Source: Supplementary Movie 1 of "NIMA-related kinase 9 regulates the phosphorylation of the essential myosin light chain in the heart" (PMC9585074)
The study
The authors look for kinases that interact with ELC, a part of the cardiac myosin motor complex, and use zebrafish embryos to test what one candidate, NEK9, does in the heart.

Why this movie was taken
It compares living embryos at 72 hours post fertilization (hpf), injected at the one-cell stage with control morpholino antisense oligonucleotide (label Ctrl, MO-ctrl), with morpholino against nek9 (MO-nek9), or with nek9 mRNA followed by MO-nek9 (label Ox + KD NEK9). Transmitted-light microscopy with no fluorescent marker; embryos anaesthetised with tricaine, mounted in methylcellulose, pigment suppressed with PTU. The paper describes lateral views of the heart, which has an atrium and a ventricle; neither is labelled in the two frames checked. Labelled clips appear to follow one another, control first and Ox + KD NEK9 last; that the MO-nek9 clip lies between is inferred. Methods state 10 s recordings; 72 hpf is the stage, not a running clock. No scale bar seen.

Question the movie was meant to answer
Do the shape and beating of the heart differ between the injection groups, and if so, how?

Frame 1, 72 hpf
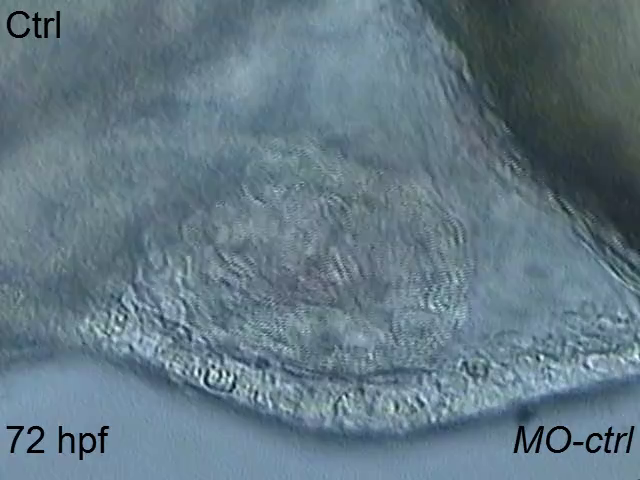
The control embryo's heart is beating in the pericardial cavity, between the yolk and the thin ventral body wall. At this stage, a zebrafish heart normally takes venous blood arriving over the yolk into the atrium, passes it to the muscular ventricle and ejects it toward the gills and body. Each beat starts with electrical excitation and calcium release, which let myosin heads pull on actin. ELC wraps the myosin lever arm, helping to stiffen it and tune force. The experiment asks whether the heart needs NEK9, a candidate ELC-interacting kinase: nek9 morpholino should lower the protein, and added nek9 mRNA tests whether any defect is specific.

Here the heart is a compact, rounded organ close to the ventral wall, with only a modest fluid space separating it from the yolk, so I see no obvious pericardial swelling. Its walls break into fine combs because they moved between the camera's interlaced fields, whereas most of the ventral wall stays sharp; combing along the yolk border suggests that motion, perhaps from inflow or tugging, reaches there too. Faint reddish tints in the heart and beside the yolk are probably blood. Chamber boundaries, contraction phase and rate cannot be judged from one frame.

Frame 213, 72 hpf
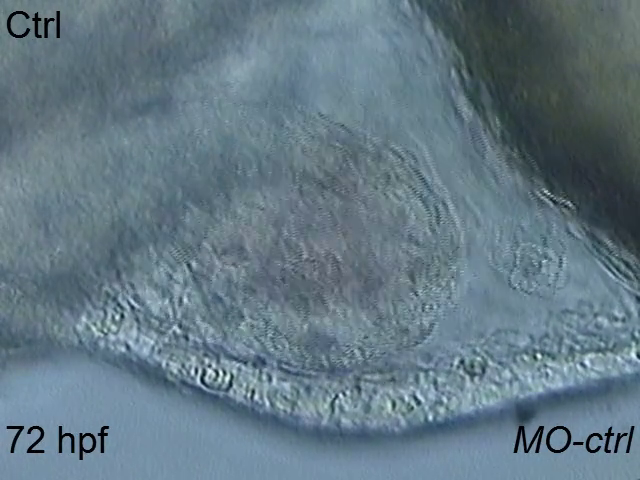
The control heart runs through about ten evenly spaced beats over this interval. In each, its yolk-facing margin swells toward the yolk and draws back, while its ventral side stays close to the body wall, as expected if cardiomyocytes shorten together and then relax as calcium is cleared and cross-bridges detach. At its widest the ventricle-like outline is roughly a seventh broader than at its narrowest, and it returns to the same extents, so this is cycling rather than a lasting change in shape; pericardial fluid occupies the space it vacates.

In the current frame the heart has just been at its smallest and is starting to widen. A reddish tint, probably blood, is strong in its middle and weak along the yolk border, and within the same beat it then spreads through the broadening heart. That is the timing expected when an overlapping atrium contracts and fills the ventricle, although the chamber boundary is not visible. A granular, rounded body in the pericardial space becomes clear only at this phase of each beat. It may be the atrial wall bulging into focus, or a cluster of proepicardial cells, which in other zebrafish form near the venous pole and are released into the pericardial space at about this age (PMC4048602).

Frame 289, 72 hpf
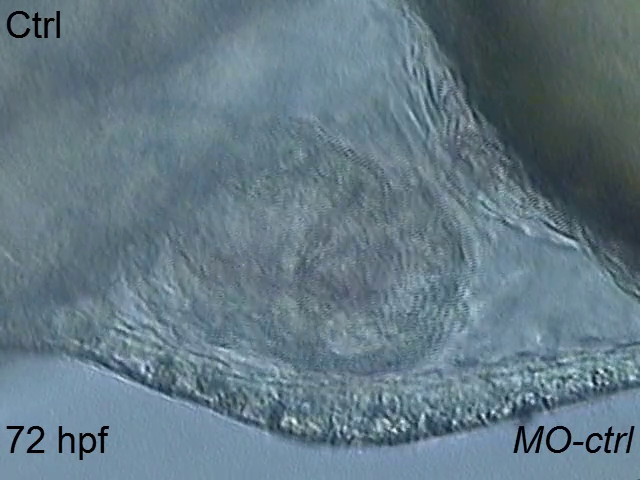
The control heart beats nearly four more times at an unchanged rhythm, and blood now appears to shift between two places in a fixed order. As the heart starts to widen, its middle is strongly tinted and the yolk border pale; by the time it is broad, a reddish patch is already gathering in the folded tissue along the yolk; as it draws in, which is the phase shown now, the heart is paler and that patch persists. That fits venous blood collecting at the inflow, probably the sinus venosus or atrial entrance, while the ventricle ejects, ready for the next filling. Such alternation needs contraction and relaxation to be well coordinated.

A curved boundary now shows inside the heart's outline, probably the wall of one chamber overlapping the other, though I cannot say which is which. The focal plane has shifted, since the round cells of the ventral wall are no longer sharp, so the clearer boundary is not remodelling. The granular body in the pericardial space disappears and returns with each beat. Tissue moved by the heart would do this, but so would a loose proepicardial cluster washed to and fro by pericardial fluid, so its identity stays open. The pericardial space shows no lasting enlargement.

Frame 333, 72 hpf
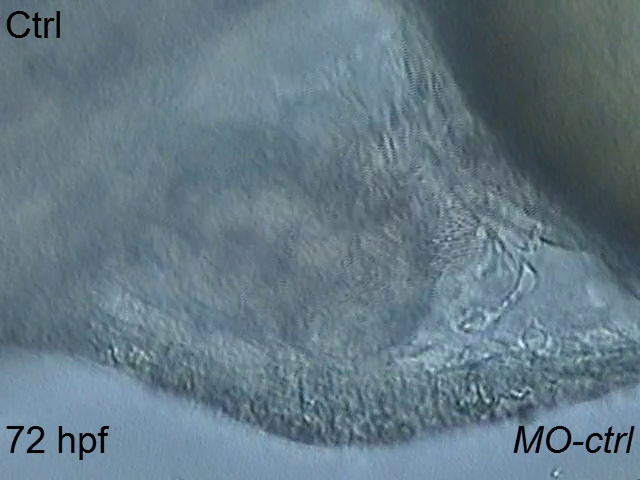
The control heart goes on filling and emptying, its yolk-facing margin drawing in and bulging out at least twice more and returning to similar extents, so contraction and relaxation stay matched. When the heart is broad, a pale band lies between its outer margin and the reddish interior. This may be the chamber wall, with myocardium and endocardium around blood, but an overlapping second chamber could look the same.

With the margin drawn in again, as now, a thin, folded strand of tissue spans the space between heart, yolk border and ventral wall; it is largely hidden or displaced when the heart fills. It is probably pericardial lining or slack wall near the inflow, pulled out as the heart recedes. The granular body noted earlier may be part of this tissue seen at another focus.

The heart itself looks fainter because focus has moved to another depth, so this is not weakening. The pericardial space still shows no lasting swelling.

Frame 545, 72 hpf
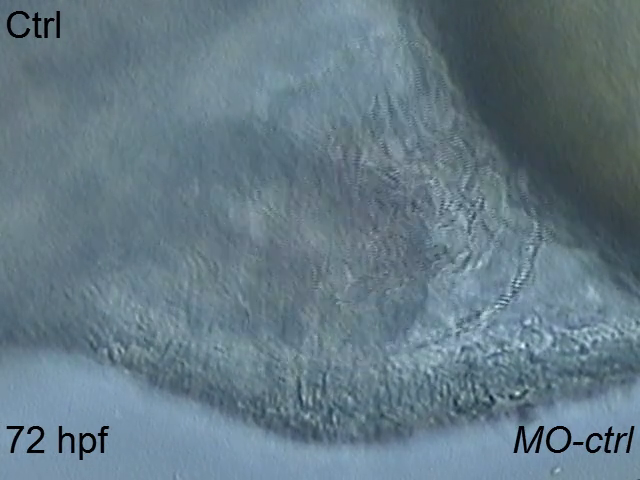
The control heart completes about ten more beats at the same rhythm, with no lasting change in size, so cardiomyocyte shortening and relaxation remain balanced. The reddish tint, probably blood, does not simply follow heart size: a broad outline can be tinted in the middle early in filling, yet paler soon after, with the tint beside the yolk. Two overlapping chambers filling at different moments explain this. Within each beat the tint builds on the yolk side while the heart narrows, then moves to the centre as it begins to widen, as expected if excitation reaches the ventricle after the atrium.

The strand now forms a smoother arc between the yolk border and ventral wall, with crumpled tissue between it and the darker heart. The arc lies close against the heart's margin when that is broad, and stands out around the tinted tissue when the heart is drawn in, so it follows the beat. This is the behaviour of a thin atrial wall that bulges as the atrium refills, so atrium is now more likely than pericardial lining. Its combing shows it is still moving, and the pericardial space shows no progressive swelling.

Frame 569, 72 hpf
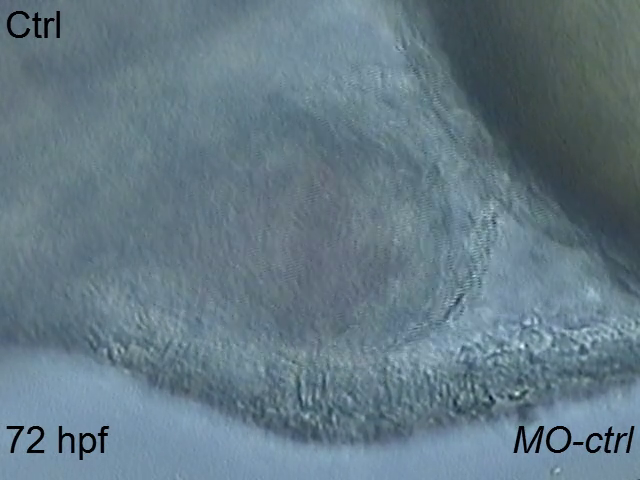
The control heart runs through just over one beat, and blood appears to advance through it in sequence. While the heart is broad and smooth-walled, its interior is pale and the reddish tint lies along the yolk border, where venous blood arrives. As the margin draws in, the tint builds in the yolk-facing part beside crumpled tissue, as the atrium refills while the ventricle ejects. Now the heart is rounded and its centre is tinted, as the atrium passes its blood on. Successive positions within a single beat support passage from the inflow through the atrium to the ventricle, although the chambers overlap and single blood cells cannot be followed.

The arc is inconspicuous at the broadest filling, separates as the heart recedes, and now lies closer around the rounded heart, which fits an atrial wall that bulges and then shortens. The ventral body wall stays still, so these are cardiac movements. The control clip has shown about 27 evenly spaced beats; if it is one 10 s recording, that is roughly 160 per minute, within the 120-180 usually quoted for zebrafish (PMC8533103). Calcium-driven myosin cycling is therefore switched on and off in the two chambers in turn, at a steady pace.

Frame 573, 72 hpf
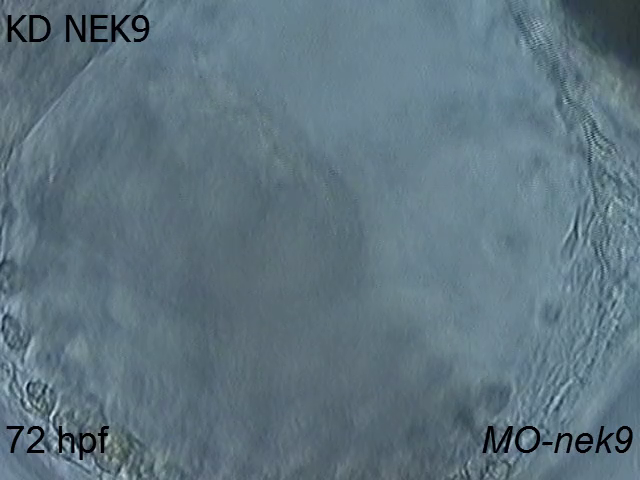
We now see a different embryo, a nek9 morphant, so the change from the control is not something that developed over time. Its pericardial cavity appears greatly swollen with clear fluid, stretching the body wall into a thin, rounded shell, where the control had only a narrow gap. Without a scale bar, the size difference is approximate.

I see no compact, blood-tinted heart like the control's. A large, blurred dome away from the yolk, with one curved edge just visible, is probably the ventricle, and the pale round area between it and the yolk is probably the atrium, out of focus. The sharp, fibrous strand along the yolk side is more likely the lining of the stretched cavity; its combing shows it is being moved, which suggests the heart still contracts.

In other zebrafish hearts, weak pumping raises venous pressure and lets fluid collect, and the swelling then stretches the heart. Weakened myosin function after NEK9 loss would fit, but kidney defects or morpholino toxicity can also cause oedema. For another sarcomeric gene, nexilin, morphants developed marked pericardial oedema although knockout fish with reduced contractility did not (PMC10730861). The mRNA rescue should help separate these.

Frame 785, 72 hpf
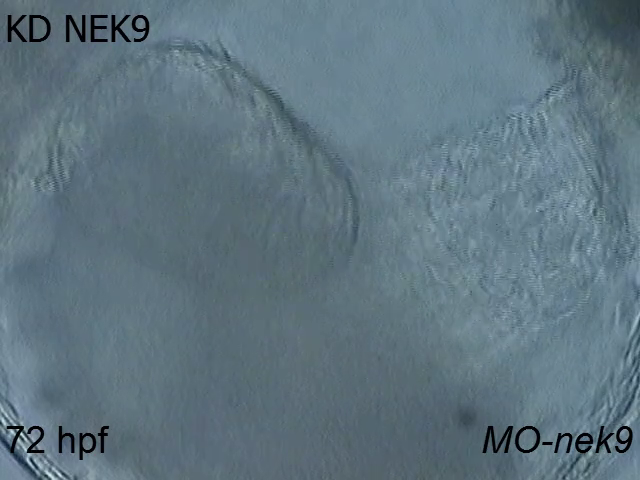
The nek9 morphant's heart still contracts, about seven beats in this interval, and two chambers can now be told apart because the focus has moved to their depth. The dome away from the yolk is probably the ventricle, and the broad, thin-walled sac on the yolk side the atrium. The beats are regular, but each takes about one and a half times as many frames as in the control, so this heart beats about a third more slowly if the clips play at the same speed.

The ventricle draws in gradually while the atrium is full, its short diameter falling by about a quarter. Then the atrium's free margin is pulled in abruptly, its wall crumpled and combed by motion, and the ventricle broadens, as it is doing now. Every atrial contraction is followed by one ventricular contraction, which suggests that excitation still passes from atrium to ventricle without dropped beats.

Neither chamber shows the reddish tint seen in the control, so few blood cells may be passing through. The chambers lie side by side, apart when the ventricle is small and nearly touching when it is full, rather than overlapping compactly; incomplete looping or stretching by the oedema could explain this. Weak force output remains a guess.

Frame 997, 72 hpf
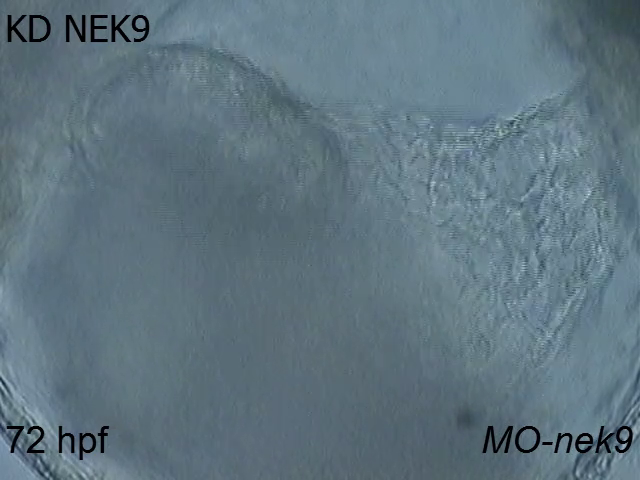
The morphant's two chambers keep contracting in alternation, about seven more beats at the same slow, regular rhythm. As the atrium refills it spreads toward the full ventricle until they nearly touch. The ventricle then passes through successively smaller outlines while the atrium stays broad. Now the ventricle is widening again as the atrial margin draws in, both combed by motion, consistent with atrial contraction helping to fill the ventricle. The same order repeats in every beat: atrium contracts, ventricle broadens, atrium refills, ventricle narrows. Conduction between the chambers is therefore probably one to one.

As the ventricle narrows, a thin sheet stretches taut to the atrium, probably atrial wall near the atrioventricular canal. The filled atrium is largely clear inside, but its wall now crowds into a net of folds as its muscle shortens. Neither chamber shows obvious blood tint. Contraction and coordination therefore persist; probably the defect lies in slowed beating, stretched heart shape or effective output, and these views cannot show whether myosin force is reduced.

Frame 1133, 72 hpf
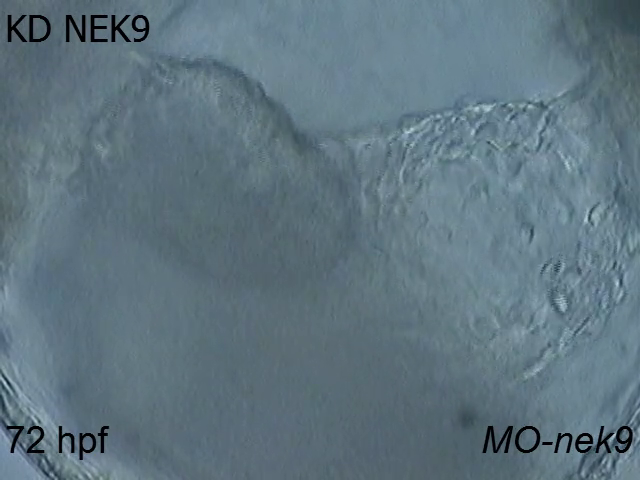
The morphant's heart keeps its slow rhythm, between four and five beats here, and its atrium now clearly holds a few loose cells. After each contraction that crowds its wall into folds, the atrium refills into a clear sac, and small rounded bodies appear inside it at changing positions. Two near its yolk-side wall are combed while the wall beside them is sharp, so they are moving independently and are probably blood cells. Another rounded body on that wall comes back to the same place in every beat, so it is more likely a wall cell or one stuck there. Some cells therefore enter, but too few to give the control's reddish tint. Poor circulation or reduced blood formation could explain that, and I cannot tell whether these cells move forward or slosh.

The ventricle repeatedly narrows and then widens until it nearly meets the atrium; now it is still broad and the atrium has just refilled beside it, the moment before the next ventricular contraction. The sheet between the chambers lengthens when the ventricle is small, as if its contraction pulls on the atrioventricular region. Cardiomyocytes therefore still shorten and relax repeatedly, while the swollen pericardial cavity shows no further change.

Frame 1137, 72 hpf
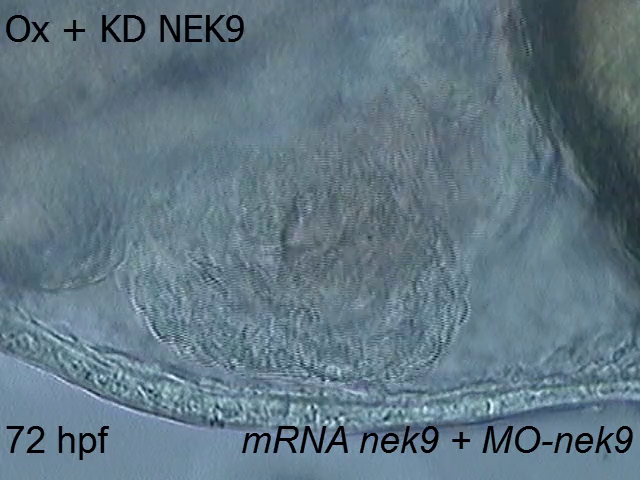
We now see a third embryo, given nek9 mRNA before the morpholino, and its heart is much closer to the control's than to the morphant's. It is a compact, rounded, beating organ with chambers apparently overlapping, close to a gently curved ventral wall, and the pericardial fluid space beside the yolk is modest. Its combed margins show fast wall movement. The reddish tint, probably blood, is back: it first extends from the heart toward the yolk border, then that region pales while the heart's interior is tinted, as if blood moves from the inflow or atrium toward the ventricle. Two views cannot prove that direction.

This embryo supports NEK9 loss as the cause of the swelling and stretched heart, since general morpholino toxicity should not be relieved by nek9 mRNA. One caveat is that mRNA carrying the morpholino's target site could also soak up morpholino. Nor does the rescue show that NEK9 acts through ELC.

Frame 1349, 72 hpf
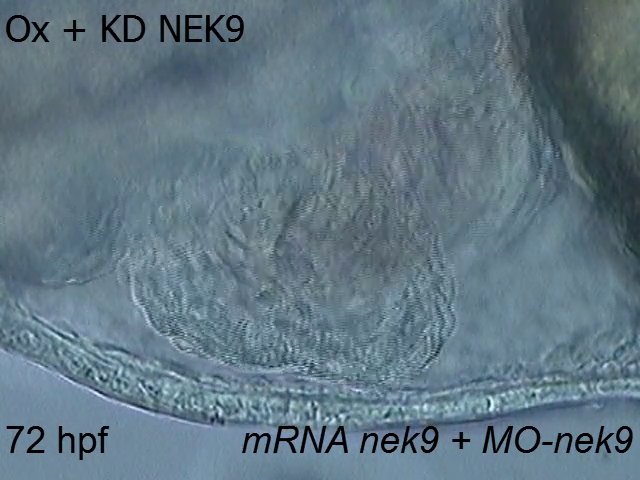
The rescued embryo's heart keeps pumping, about twelve evenly spaced beats, with its two regions filling in turn. Each beat takes slightly fewer frames than in the control and little more than half as many as in the morphant, so the slow rhythm has gone. For much of each beat, as now, the rounded ventral part, probably ventricle, is drawn in with a scalloped margin, while a curved sac beside the yolk, probably atrium or inflow, is broad and tinted with what is likely blood. The tint then gathers in the middle of the heart, and next the ventral part is widest and smoothest, its interior strongly tinted and the yolk border pale. This order repeats within single beats and supports passage of blood from inflow through atrium to ventricle, although individual cells cannot be followed.

A dark curved edge inside the heart sharpens and fades with the cycle. It may be a folded chamber wall or the atrioventricular junction.

The wall's return to similar outlines means contraction and relaxation remain matched, and the pericardial space stays modest. Unlike the morphant, this heart carries visibly tinted blood in a compact shape and beats briskly, but one embryo cannot show how consistent that is, and force is not measured.

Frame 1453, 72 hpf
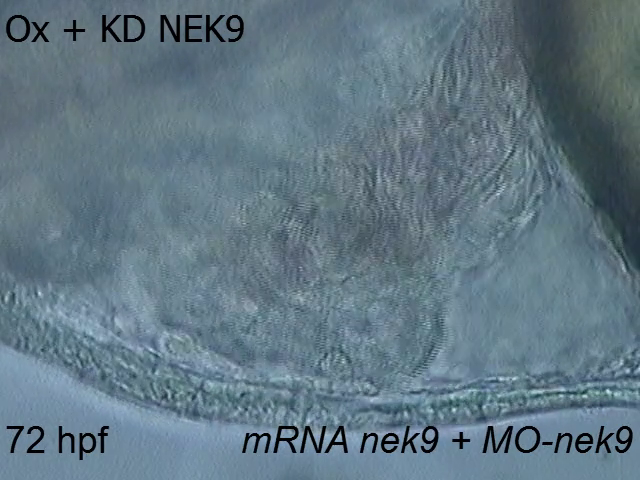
The rescued heart goes on beating, about six times at an unchanged pace, its ventricular outline narrowing by about a fifth in width and never settling at a new size, so cardiomyocyte shortening is still matched by relaxation. Blood tint shifts with the beat: it lies in the sac beside the yolk while the probable ventricle is drawn in, then deepens inside the heart as the yolk border pales. Now it forms a nearly continuous band from the yolk border to the narrowing heart, the phase in which the atrium refills from the inflow while the ventricle ejects. Overlap of the chambers hides where one ends and the other begins.

When drawn in, the ventricular margin thickens into a scalloped, double contour, probably myocardium buckling as its cells shorten. Early trabeculae could contribute, since in other zebrafish they start to form around 60 hpf and are clear by 72 hpf (PMC5477525).

The ventricle's fading edge and the sharper fibrous inflow tissue come from a change of focus, not weakening. The pericardial space stays modest, so this embryo continues to resemble the control in shape and brisk rhythm; relative force remains unmeasured.

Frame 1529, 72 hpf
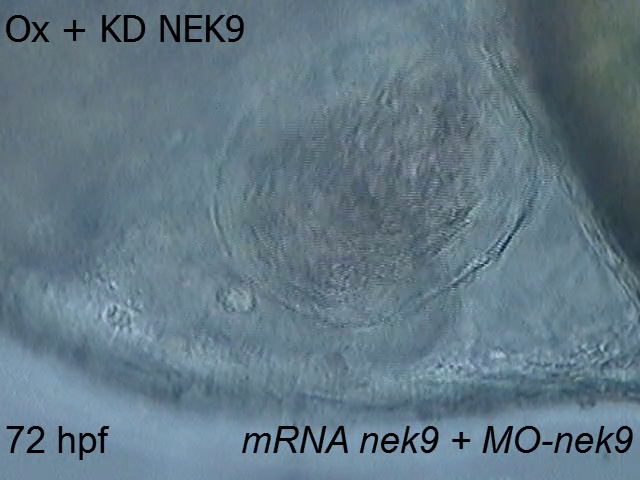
The rescued heart's atrium is now distinct: a large, rounded, thin-walled chamber packed with what is probably blood, overlapping the smaller, smoother ventricle on its ventral side, as in a looped heart. Focus has moved to the atrium's depth, so this is not new growth.

The chambers fill reciprocally in each of about four beats. When the ventricle is broad and tinted, the atrium is reduced to crumpled tissue near the yolk; as the ventricle narrows, the atrium refills beside the yolk; when it is fullest, as about now, the ventricle is still drawn in, and it broadens immediately afterwards. Atrial contraction therefore precedes ventricular filling within a single beat, consistent with excitation passing from atrium to ventricle.

During each atrial refilling, the tinted interior lies toward the yolk while a thin outer arc stands off from it. Perhaps endocardium and blood are separated from the muscle wall by matrix, since in other zebrafish cardiac jelly persists in the atrium for at least the first six days (PMC5477525), or the arc is pericardial lining. The morphant also alternated, but its chambers were stretched apart, slow and almost bloodless, so the rescue here is clearest in shape, blood filling and beat rhythm.

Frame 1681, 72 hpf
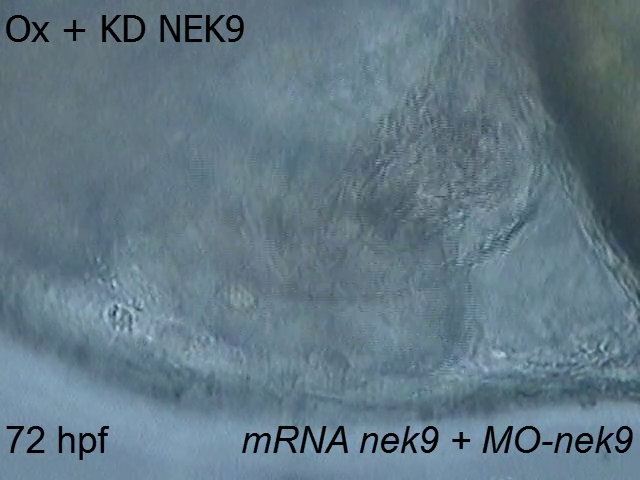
The rescued heart keeps exchanging blood between its chambers, between eight and nine beats here, and its two halves appear joined at a narrow waist. In every beat the full atrium shrinks to crumpled tissue beside the yolk as the ventricle becomes broad and tinted; then the ventricle narrows while the atrium refills. Now both chambers are intermediate and combed. The ventricle was broad just before and is drawing in, so the tinted atrium is refilling from the inflow while the ventricle ejects. The dark, constricted region between them is probably the atrioventricular canal, which should be closed at this phase; blood would cross it later, when the atrium contracts.

The pale gap between blood and outer arc recurs at partial atrial filling. The arc folds inward as the atrium empties, so it is more likely atrial wall, or a layer attached to it, than the fixed pericardial lining I offered as an alternative.

The broad ventricle has a dark rim and patchy interior, perhaps myocardium with early trabeculae, though it is out of focus. Its return to similar extents, its steady rhythm of about 31 beats over the clip and the modest pericardial space support rescued shape, filling and beating; force remains unmeasured.

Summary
All three embryos are at 72 hpf, so the order of the clips (control, morphant, rescue) is not a time course. In the zebrafish heart, excitation and calcium release let myosin, whose lever arm carries ELC, pull on actin first in the atrium and then in the ventricle, moving blood from the yolk-side inflow toward the gills and body. In the opening clip, the control heart is compact and beats about 27 times, and within each beat a reddish tint, probably blood, moves from the yolk side to its interior. In the middle clip, the nek9 morphant has a swollen pericardial cavity and two chambers set side by side. They still contract in strict alternation, but only about 18 times in a clip of similar length, and the atrium is clear apart from a few loose cells. In the final clip, the heart given nek9 mRNA is again compact and blood-tinted, with overlapping chambers that fill reciprocally across a narrow waist, and it beats about 31 times. Each heart returns to similar outlines, so contraction and relaxation persist in all three.

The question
Shape differs clearly: the control frames show a compact heart in a modest pericardial space, the MO-nek9 frames show side-by-side chambers in a swollen cavity without visible blood tint, and the Ox + KD frames largely restore the control's form and blood filling. This supports NEK9 loss as the cause, although one embryo per group cannot show how consistent the effect is, and the mRNA could soak up morpholino if it carries the target site.

Beating also differs. All three hearts are regular, with one ventricular contraction for each atrial one visible in the morphant and rescue. The beat lasts about 21 frames in the control, 31 in the morphant and 18 in the rescue, so the morphant is about a third slower than the control and the rescue slightly faster, provided the clips play at one speed. If each is a 10 s recording, these are roughly 160, 110 and 185 beats per minute. The morphant ventricle still narrows by about a quarter across its short diameter, so contraction is not grossly lost, but the hearts lie at different angles and depths, so force and ejected volume cannot be compared. Nor does the movie test whether NEK9 acts through ELC.

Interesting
First, the morphant's atrium and ventricle keep alternating one to one, with no missed beats, although the rhythm is slow. NEK9 loss may spare atrioventricular conduction while slowing the pacemaker, or the slowing may follow from oedema, general delay or temperature. I am confident of the alternation, and of the slowing in this embryo if playback speed is equal; calcium or voltage imaging in many embryos at fixed temperature would test it.

Second, the morphant's atrium holds a few moving rounded bodies, probably blood cells, but no tint. Few cells may enter because flow is poor, or too few may be made. The difference in tint is clear; its cause is a guess. A gata1 reporter could count red cells and track their direction, and earlier stages could show whether poor flow precedes the oedema.

Third, in the rescued heart, a pale gap separates the blood from an outer arc each time the atrium refills. It may be matrix-rich cardiac jelly between endocardium and myocardium, which in other zebrafish persists in the atrium well past this age (PMC5477525), but overlapping layers could look similar, so confidence is low. Endocardial and myocardial reporters with a hyaluronan probe, in all groups, would test this.

